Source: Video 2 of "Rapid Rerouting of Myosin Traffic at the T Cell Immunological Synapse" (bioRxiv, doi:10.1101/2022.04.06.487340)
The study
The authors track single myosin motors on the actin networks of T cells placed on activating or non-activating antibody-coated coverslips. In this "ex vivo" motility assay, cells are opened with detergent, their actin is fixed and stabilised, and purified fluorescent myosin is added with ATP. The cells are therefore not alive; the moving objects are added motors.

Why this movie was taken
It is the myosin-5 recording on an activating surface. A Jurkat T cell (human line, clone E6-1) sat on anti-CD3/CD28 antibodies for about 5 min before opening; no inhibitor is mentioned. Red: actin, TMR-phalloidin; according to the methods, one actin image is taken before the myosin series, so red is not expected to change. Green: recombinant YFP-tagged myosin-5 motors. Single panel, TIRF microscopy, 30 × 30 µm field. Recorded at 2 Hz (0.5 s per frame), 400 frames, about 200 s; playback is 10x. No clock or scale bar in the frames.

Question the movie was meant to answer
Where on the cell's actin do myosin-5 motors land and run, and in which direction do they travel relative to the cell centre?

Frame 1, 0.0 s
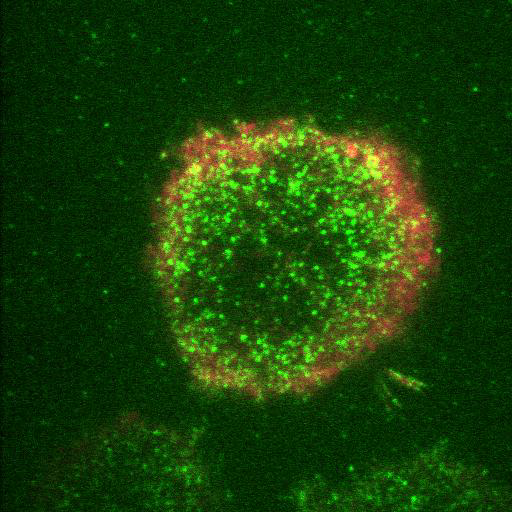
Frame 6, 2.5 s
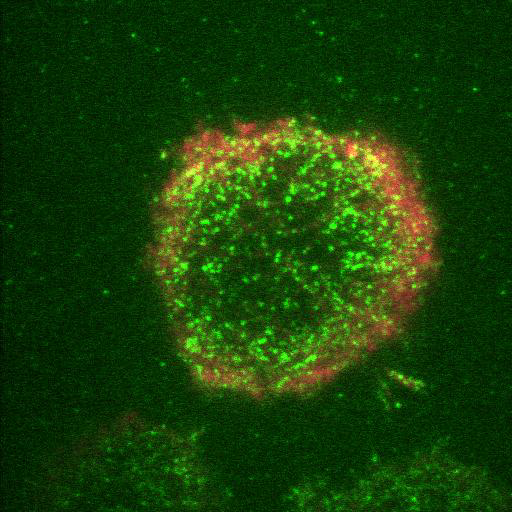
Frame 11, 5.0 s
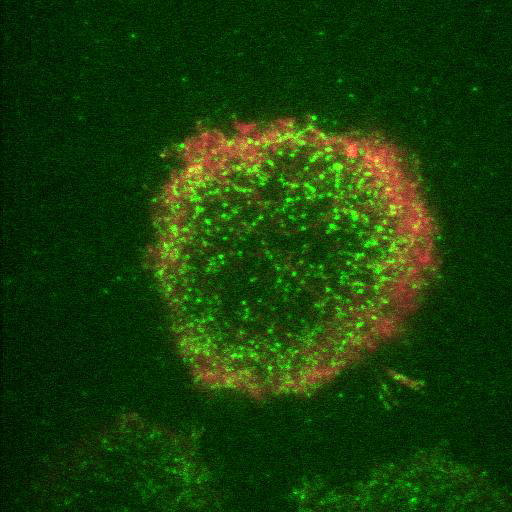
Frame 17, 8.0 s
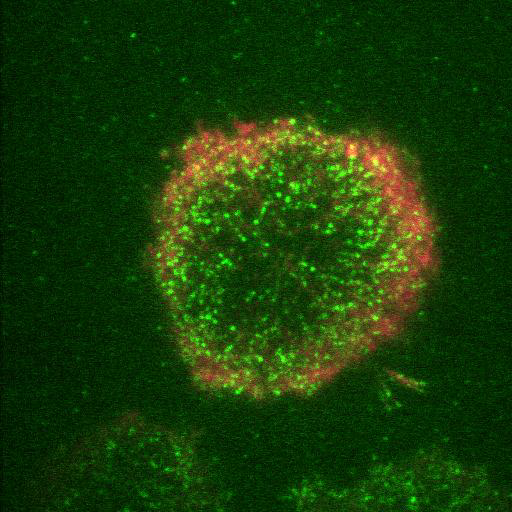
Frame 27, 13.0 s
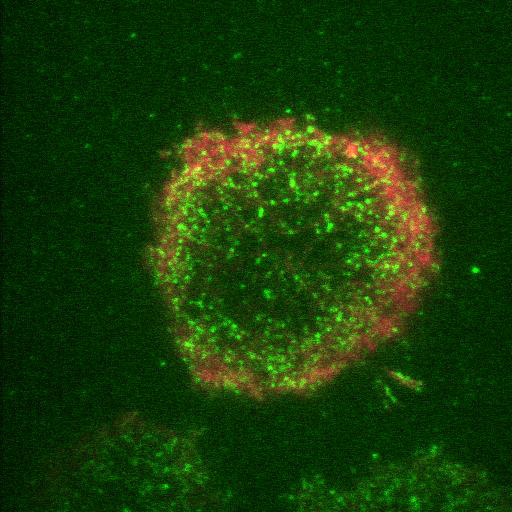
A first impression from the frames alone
Myosin-5 walks mainly toward the cell centre on the actin of an activated T cell. Seen and measured in earlier notes: clearly radial runs go inward about three times as often as outward, in every interval, while motors stuck to the coverslip stay in place, so drift is not the cause. Known: myosin-5 walks to barbed ends, and the branched rim of a T cell contact is expected to have barbed ends mostly facing the membrane. Inference: the filaments this motor can use under the activated cell form a population with inward barbed ends, distinct from the simple lamellipodium picture. Such tracks could carry cargo toward the middle of the synapse. Frames of this single cell cannot identify the filaments.

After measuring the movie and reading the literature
Myosin-5 runs inward on activated T cell actin
In the one whole activated T cell of this movie, added myosin-5 motors run toward the cell centre about three times as often as away from it, which is real but is already the headline result of the source paper, with this very cell shown in its Figure 2A.

Tests that could not be done come first. No second activated myosin-5 movie is supplied, the two neighbouring cells gave too few runs and disagreed (7 in to 3 out; 2 to 9), and the activated myosin-6 movie yielded too few reliable tracks to judge. What follows is measured on one cell.

Myosin-5 walks toward the barbed ends of actin. At the edge of a T cell contact, new branched actin is expected to point its barbed ends at the membrane, so the motor should run outward. In this cell it mostly runs inward. After correcting a slow drift, automated tracking counted 337 inward and 105 outward radial runs, leaving out the detached filaments beside the cell. The excess is present in all five time windows. It is absent within 1.5 um of the edge (16 to 18) and strong at least 3 um inside (242 to 46).

The field is crowded, and shuffled frames give as many loose tracks, though without a bias. Stricter detection removes most of these and keeps the excess, 148 to 47. The excess is not equal all round: under that stricter test the right flank has 75 to 8, the top flank 16 to 19. A tracking-free correlation was inconclusive.

The same motor ran outward on the non-activated cell, 46 in to 264 out, and on the detached filaments, 6 to 28. So the measurement does read direction.

The most likely cause is that the filaments myosin-5 can use inside the rim have inward barbed ends. This is inferred from the known direction of the motor. A distinct network is a further step that the movie does not test. The paper's drug experiments help: with Arp2/3 inhibited, central traffic stays inward while outer traffic turns outward; a tropomyosin inhibitor makes motors circulate.

None of this is new. The source abstract states it, the text cites this video for it, and the middle activated cell of Figure 2A is this cell, with its run map showing the same strong right flank. Figure 4B shows the zone dependence, and the myosin-6 comparison and possible cargo are also treated. Table S1 lists 49 untreated activated Jurkat cells for myosin-5. Two cautions apply to the paper's generality: a few activated cells lie outside the inward cluster of Figure 5B, and seven spiky, outward-running activated cells were excluded on suspicion of faulty coating.

The nearest other papers I opened concern actomyosin arcs in T and B cell contacts, and I saw no motor headings in the passages read. What remains is the uneven flank pattern in one cell, visible in the published map.

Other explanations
1. Tracking error in a crowded field (about 600 to 850 spots per frame). For: shuffling gives equal numbers of loose runs. Against: these are unbiased and mostly vanish under strict filters while 145:55 and 38:14 remain. As cause of the bias, 0.01.
2. Drift. Against: uniform, 100 times slower than runs, and corrected; the right and left flanks both run inward, in opposite image directions. 0.01.
3. Choice of centre. Against: ratio 3.1 to 3.5 after 10 px shifts. Below 0.01.
4. Motor selection: myosin-5 uses a minor, perhaps tropomyosin-marked, set of filaments pointing inward while most actin does not. For: myosin-6 headings do not mirror myosin-5; TR100 removes the inward bias in the paper. Against: nothing direct; not tested in this movie. A refinement of the main explanation, and the authors' view; 0.6.
5. Filaments reoriented by opening or stabilising. For: not excluded by the movie. Against: microvilli and spears keep the expected polarity. 0.05.

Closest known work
Nearest: the source preprint 10.1101/2022.04.06.487340 (opened, most of it read): same cell, same observation, same interpretation; nothing substantial is left as new.
PMC5560663 (passages opened): actomyosin arcs in mouse T cells, and describes formin-made linear filaments starting at the synapse edge and bent into anti-parallel arcs. Same kind of contact; the passages returned give no myosin-5 headings.
PMC9142150 (passages opened): B cell synapse, mDia1 filaments from the edge feeding myosin-2 arcs; actin structure and flow in living cells, not motor headings.
PMC12936205 (not opened, abstract only): outward receptor microcluster motion on actin waves; different object.
Brawley and Rock 2009 PNAS, cited by the source (reference seen in a check, not found in search 20, not opened): earlier unconventional-myosin traffic assay in cells. Searches in checks found no other report of single-myosin headings on T cell actin.

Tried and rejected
A tracking-free radial correlation did not settle the matter: asymmetries were small, the main movie's middle zone and its inner zone differed in the inward direction (-0.0080 against -0.0119, -0.0033 against -0.0068), its edge the other way (-0.0155 against -0.0071), and the myosin-6 non-activated movie looked similar, so it cannot tell the conditions apart. Only the outward edge of the non-activated myosin-5 cell stood out. It is not used as support. A first version gave no output. The neighbour cells were tried as replicates and were too sparse. An earlier draft said the bias holds on all four flanks; the strict test on the top flank contradicts that and the claim is withdrawn.

